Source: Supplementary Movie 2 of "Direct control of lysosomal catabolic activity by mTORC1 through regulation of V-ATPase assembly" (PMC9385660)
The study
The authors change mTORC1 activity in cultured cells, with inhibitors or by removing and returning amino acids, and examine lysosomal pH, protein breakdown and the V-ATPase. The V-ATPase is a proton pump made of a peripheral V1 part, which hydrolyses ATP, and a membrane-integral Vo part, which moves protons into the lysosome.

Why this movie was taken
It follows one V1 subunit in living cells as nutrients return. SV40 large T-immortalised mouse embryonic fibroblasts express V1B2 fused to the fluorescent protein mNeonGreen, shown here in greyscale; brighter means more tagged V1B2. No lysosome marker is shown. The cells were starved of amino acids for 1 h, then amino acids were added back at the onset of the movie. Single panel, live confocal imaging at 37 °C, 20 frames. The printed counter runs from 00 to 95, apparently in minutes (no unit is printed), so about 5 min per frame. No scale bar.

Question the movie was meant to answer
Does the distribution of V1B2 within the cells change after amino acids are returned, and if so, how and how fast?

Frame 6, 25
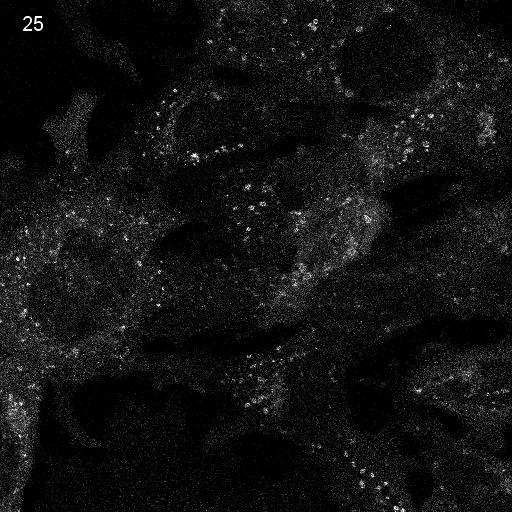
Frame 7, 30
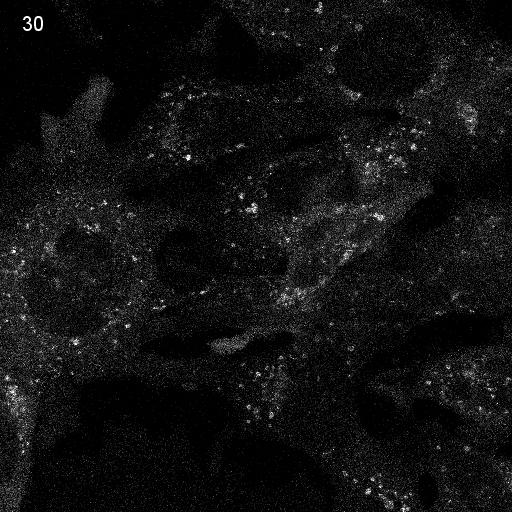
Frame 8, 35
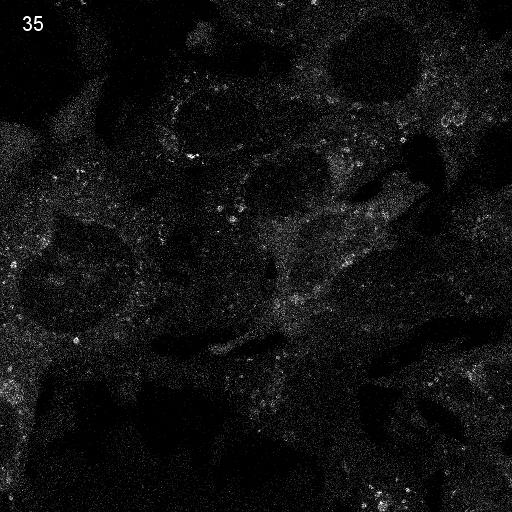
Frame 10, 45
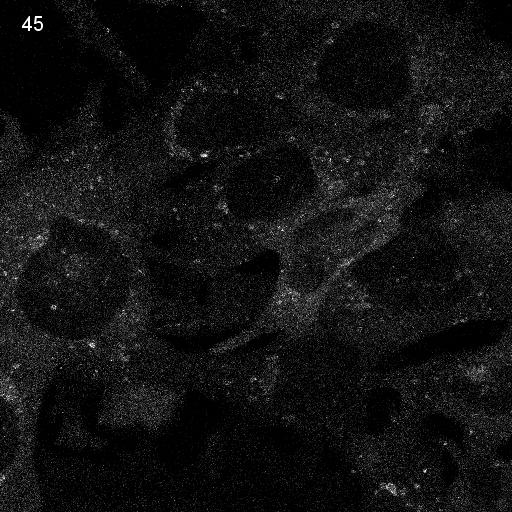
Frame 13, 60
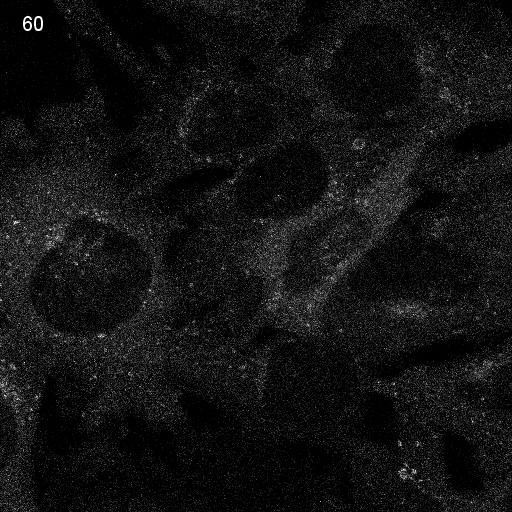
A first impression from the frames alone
V1B2 puncta are stable for about half an hour after refeeding, then fade in neighbouring cells together. Frames: puncta are about as numerous at clock 30 as at 00. They drop visibly at 35 in several cells at once, continue to fall to 45 and nearly level off by 60, while the haze does not dim. Established: mTORC1 reactivates within minutes of amino acid return and V1-Vo exchange can be fast, so a simple on/off equilibrium should respond sooner. Inference: a slow intermediate step that loses or modifies an assembly factor, or a threshold such as refilling of lysosomal amino acids, may sit between mTORC1 and V1 release. The shared onset argues against cells responding independently at random times. It is also what a focus step would produce, and several nuclei sharpen at the same time.

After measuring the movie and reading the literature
V1B2 stays on puncta 30 minutes after refeeding
In one film of starved mouse cells given amino acids back, a detachable part of the lysosome's proton pump stayed on small spots for about 30 minutes and then faded in neighbouring cells within about 15 minutes of each other, later than the paper's "within 20 min", and the film alone cannot say whether the cells waited or the food reached them late.

What cannot be tested comes first: this movie has no lysosome marker, mTORC1 reporter, z-stack, starved control or replicate, so the cause of the delay stays open.

When starved cells regain amino acids, mTORC1 switches on and the V1 part of the proton pump should leave lysosomes. The paper says most V1B2 does so within 20 min and cites this movie with Fig. 4f.

The movie, as labelled, differs. Puncta signal per cell area is as high at clock 30 as at 00 (1.31 against 1.05), then 0.85 at 35, 0.58 at 45 and 0.45 at 60; diffuse signal is flat. A delayed exponential fits better than an undelayed one, with onset at 30 min (bootstrap 28-32). The delay appears in 7 of 7 hand-followed, partly overlapping cell regions, with onsets of 26-38 min, and the largest drop ends at 35 in 5 of 7. In blocks, 7 of 9 give 30-33 min.

Some measurements speak against a tidy plateau. Individual regions dip at 05 or rise before falling, and only 4 of 7 stay below their early minimum by 45. The field-wide rise is not statistically secure. "Together" is therefore within about ten minutes.

Focus is not fully excluded. An adaptive fit holds the upper-right nucleus steady while nearby puncta fall more than five-fold, but a fixed window shows a contrast step at 30-35 in two nuclei. Matched sharp frames at 20 and 55 still differ three-fold in puncta there, so I give focus about 15%.

The proposed slow intermediate step is not decided. Fig. 4f loses V1B2 puncta by 10-20 min while Voa3 persists. By 30 min of refeeding mTORC1 targets are phosphorylated again, membrane V1 is reduced and pH has recovered. In other cells mTORC1 responds within 2-10 min. A shared onset shows little, because cells share one bath. Cell-free gaps also grow until 30 and then close. I favour late effective amino-acid arrival (45%) over a real lag (30%). This is inference, and two facts oppose it: the caption puts addition at onset, and the only stage jump is at 00-05.

The nearest opened paper is the source itself. What is left as new is the measured plateau in one field and its mismatch with the stated 20 min. Searches found no such lag.

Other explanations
1) Biological lag between refeeding and V1 release (about 30%). For: caption timing; RSS 0.17 v 0.73; 7 of 7 regions. Against: Fig. 4f and the 30-min endpoints in the same cell type. The shared onset cannot discriminate, because all cells share one bath; fitted onsets also spread 26-38 min.
2) Focus or cell-shape change causes most of the loss (about 15%). For: nucleus/rim contrast steps at 30->35 in 2 nuclei; the left nucleus shifts a little; cells respread after 30. Against: upper-right nucleus was as sharp at 20 (ratio 0.33, puncta 0.90) as later (0.44 at 55, puncta 0.31); adaptive fit shows no step; puncta were abundant at 00 with clear nuclei. Cannot be excluded without z-stacks.
3) Recovery from handling or temperature stress, or another unrecorded event (about 8%). For: retraction until 30, then respreading. No test available.
4) Bleaching, display scaling, drift (about 2%). Against: flat mean and diffuse levels; no rigid shift at onset.

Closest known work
NEAREST, opened: PMC9385660 (source). Same construct and refeeding; reports release within 20 min. New here: only the measured ~30 min plateau in its own Movie 2 and the mismatch with that statement.
PMC5059141 (opened): mTORC1 reaches lysosomes within 2 min and S6K phosphorylation peaks at 10 min after amino acids, in HAP-1/HEK-293 cells; V1 release not measured.
PMC13534531 (opened, passages): same tagged V1B2/Voa3 design; mRAVE in assembly under torin or starvation; no refeeding kinetics in passages found.
PMC11151095 (opened, passages): V1G1 membrane-cytosol exchange and V1 loss in lysosome reformation, without mTORC1 change.
PMC4646367 (tried, not in the open collection; cited for starvation-dependent assembly): reversal timing unchecked.
PMC8976005 (abstract only): STK11IP, an mTORC1 substrate affecting acidification. PMC12332402 (abstract only): RagA-CCT-V1, Drosophila.

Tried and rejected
Bleaching, saturation, lateral drift as causes. Literal per-cell stability: fails, with dips at 05 and early rises. A continued build-up as under torin: suggestive only, bootstrap includes no rise. A medium change at clock 30: no stage jump there. Global defocus as the sole cause: disfavoured, not excluded, since fixed-window contrast steps in two nuclei. Fits for the upper-middle nucleus were unstable in a check and not used; nucleus/rim ratios for the bottom-centre, right and lower-right regions in a check are not nuclear measures and were ignored. A check failed and was redone as a check. Ten-search limit: no refeeding lag found.

